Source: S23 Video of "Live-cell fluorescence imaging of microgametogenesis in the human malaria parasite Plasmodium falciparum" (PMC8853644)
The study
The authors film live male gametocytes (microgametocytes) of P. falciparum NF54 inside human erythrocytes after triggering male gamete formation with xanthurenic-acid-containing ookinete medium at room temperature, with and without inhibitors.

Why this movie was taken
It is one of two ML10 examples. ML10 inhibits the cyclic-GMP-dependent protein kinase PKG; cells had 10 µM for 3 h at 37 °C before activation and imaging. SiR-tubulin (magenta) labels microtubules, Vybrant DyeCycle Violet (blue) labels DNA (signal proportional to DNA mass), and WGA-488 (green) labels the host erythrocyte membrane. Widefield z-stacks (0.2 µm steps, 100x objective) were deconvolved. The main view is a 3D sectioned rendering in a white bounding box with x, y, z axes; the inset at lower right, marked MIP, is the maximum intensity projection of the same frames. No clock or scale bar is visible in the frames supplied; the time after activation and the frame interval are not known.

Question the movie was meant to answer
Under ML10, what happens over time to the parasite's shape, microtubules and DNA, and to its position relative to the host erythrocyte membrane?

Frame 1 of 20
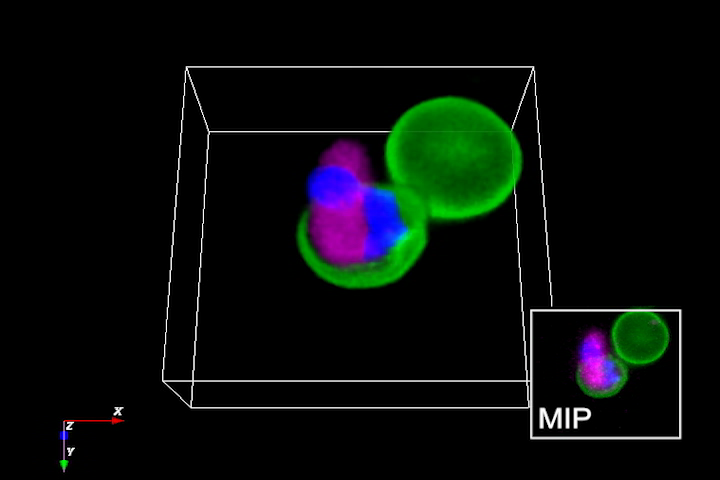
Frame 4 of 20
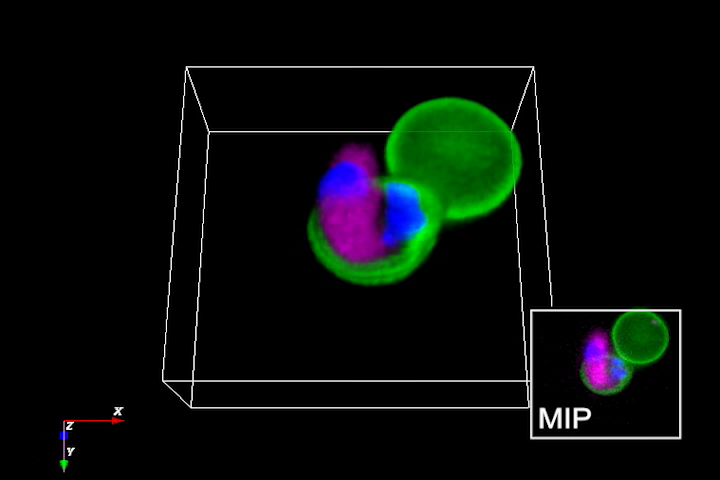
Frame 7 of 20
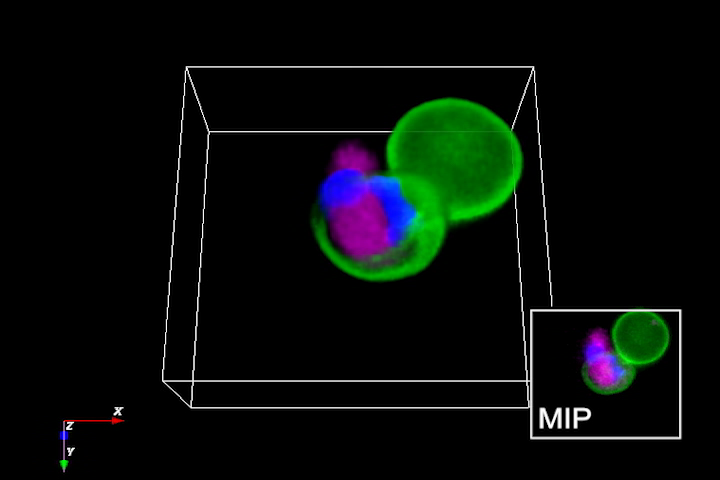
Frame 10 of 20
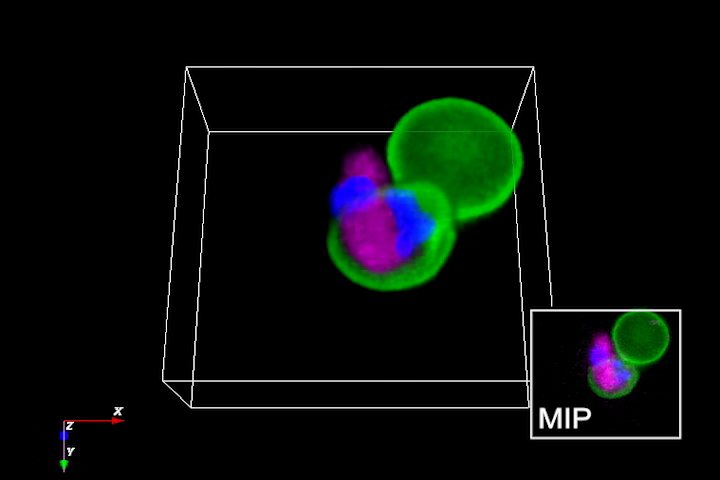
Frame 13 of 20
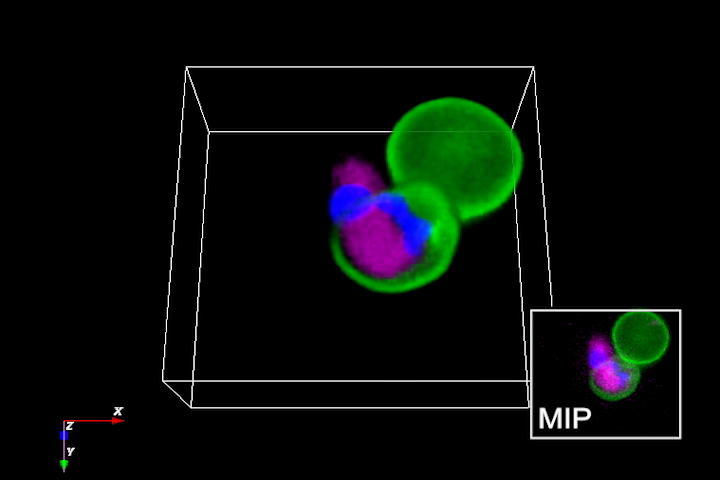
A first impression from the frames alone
Elongated, PKG-inhibited gametocyte appears to lie half outside its host, with no rounding and no advance. Seen: SiR-tubulin fills an end with no detectable WGA around it at every sampled time point, while WGA cups the other end and the host outline closes across the waist in the MIP. The projection does not lengthen. Known: rounding normally accompanies or precedes egress, and PKG block stops rounding. Inference: the host may have been open before or despite the block, so host opening could be separable from rounding. Alternatively, handling ruptured a fragile host, or activation began before full inhibition. A stable half-out state would also suggest that opening the host is not enough and that later shape change or motility is needed to leave.

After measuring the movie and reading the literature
Drug-blocked malaria parasite sits part-way out of its host
In one filmed cell, a male malaria parasite treated with a PKG inhibitor stays elongated with about 40% of its length outside the stained red-cell outline for roughly half a minute, a state the source paper already names and counts as incomplete egress.

The cell is as the first reader described it, and the paper already reports it. What cannot be tested here comes first: no raw z-stack, vacuole marker, unactivated control or earlier footage is available, so what opened the host, and whether it is truly open rather than overlapped, is inferred.

Seen, in 1 of 1 cell at 7 of 7 time points: an elongated gametocyte sits in a green host cup with one end bare. Raised gain shows no host contour around that end. Along the side away from the neighbouring red cell, WGA falls from above 100 grey levels at the cup to 1-7 over the last third of the tubulin body. In the projection 34-45% of the length is exposed, and body length holds at 64-66 pixels. The same measure gives zero in the other ML10 cell, which is visibly enclosed.

'No advance' needs a caution. The 20 frames are seven images, repeated. Figure panels of this cell are about 4.4 s apart from 10:13 after activation, so the movie spans roughly 26 s by inference. It shows neither the opening nor the outcome.

Evidence against the simple reading: a green line crosses the waist in later frames, and in S20, a CDPK4-inhibited cell, tubulin shows at both ends of a closed outline. Both suit a parasite lying over a ghost. The lower end nesting in the cup favours partial exit. Among five other movies, S20 is the only, ambiguous, repeat; S24 is enclosed; S18 and S19 are free from the start; untreated S3 rounds, then leaves.

The source paper captions this cell as incomplete egress, counts 8% of 25 ML10 cells against none of 58 untreated, and draws it in its scheme. That ML10 difference is not significant by itself (p=0.088); pooling with 1294 gives p=0.014.

The interpretation divides. Host opening without rounding is supported, mainly by the paper's 50% full egress among ML10 cells that kept a falciform shape, and by one filmed cell here. The idea that shape change or motility is needed to leave is not supported, for the same reason. Fragile hosts rupturing during staining or transfer remain my leading cause, untested, ahead of a programmed PKG-independent step.

Other papers read agree that PKG block stops rounding, and the WGA egress assay scores round cells, so it would miss this class. Counting half-out elongated cells before activation, with a vacuole marker and the inhibitor-resistant PKG line, would decide. As a finding it is real but already reported.

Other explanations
1. Overlap in depth: an extracellular falciform parasite lies above or below an emptied host ghost. For: green crosses the waist in later frames; in S20 tubulin shows at both ends of a closed outline. Against: in the 3D section the lower end nests in a green-free cavity of the cup. About 18%. Needs the raw z-stack; not testable here.
2. Dim or stretched continuous membrane below display threshold. For: deconvolved, display-scaled, compressed data. Against: median zero at the tip, while the S24 host is continuously visible. About 10%.
3. Stress or handling rupture (a cause, compatible with the main reading). For: the authors call early 1294 egress a probable stress response, and full egress is alike in ML10 (50% of 25) and untreated (53% of 58). Against: 0 of 58 untreated cells were incomplete. No unactivated count was found in the passages read.
4. Incomplete inhibition. Against: 3 h at 37 C in 10 uM ML10, no rounding, no tubulin rise. Unlikely.
5. Repeated frames exaggerate stability. True; it shortens the evidence to 7 time points but does not create the state.

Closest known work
Nearest: PMC8853644 (opened; the source): same cell, same phenotype, counted and drawn. Left as new: nothing in the observation; only the explicit separability argument, untested.
PMC5585294 (opened passages): ML10 blocks rounding of wild-type but not PKG-T618Q gametocytes; host opening in gametocytes not in the passages read.
PMC3484397 (opened passages; review): PKG inhibitors block rounding and exflagellation; PDE-delta disruption severely reduces rounding and appeared to inhibit egress. No half-out cells in the passages read.
PMC4194377 (opened passages): WGA egress assay; describes rounding first, then egress; scores round cells only, so elongated half-out cells would be missed.
PMC9934914 (opened passages): another inhibitor gives rounded cells with mixed egress, the opposite uncoupling; its ML10 Fig S8 not viewed.
PMC10584170 (opened passages): ML10 gives mostly an unactivated phenotype; egress not visualised.
PMC5824807 (search abstract only, not opened): ordered membrane rupture in P. berghei.

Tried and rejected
A filled-host mask for area outside the host failed in S23 (67-80%; inferred cause, the outline does not close at the threshold) and was replaced by the length profile; the S20 area figures use that same mask, on an outline that does close. Whole-parasite circularity was unstable because DNA and tubulin masks merge and split (0.46-0.71 in 3D, 0.44-0.67 in MIP). Incomplete egress tested from published percentages: ML10 about 2/25 v 0/58, Fisher p=0.088, not significant, so the count does not show that ML10 causes the state; 1294 3/20 v 0/58, p=0.015; pooled p=0.014, which mixes two drugs (2/25 inferred from 8%). DNA beside the tubulin body (one round spot plus irregular spots in the cup) was noted and not resolved: second parasite or displaced nuclear material are both possible.

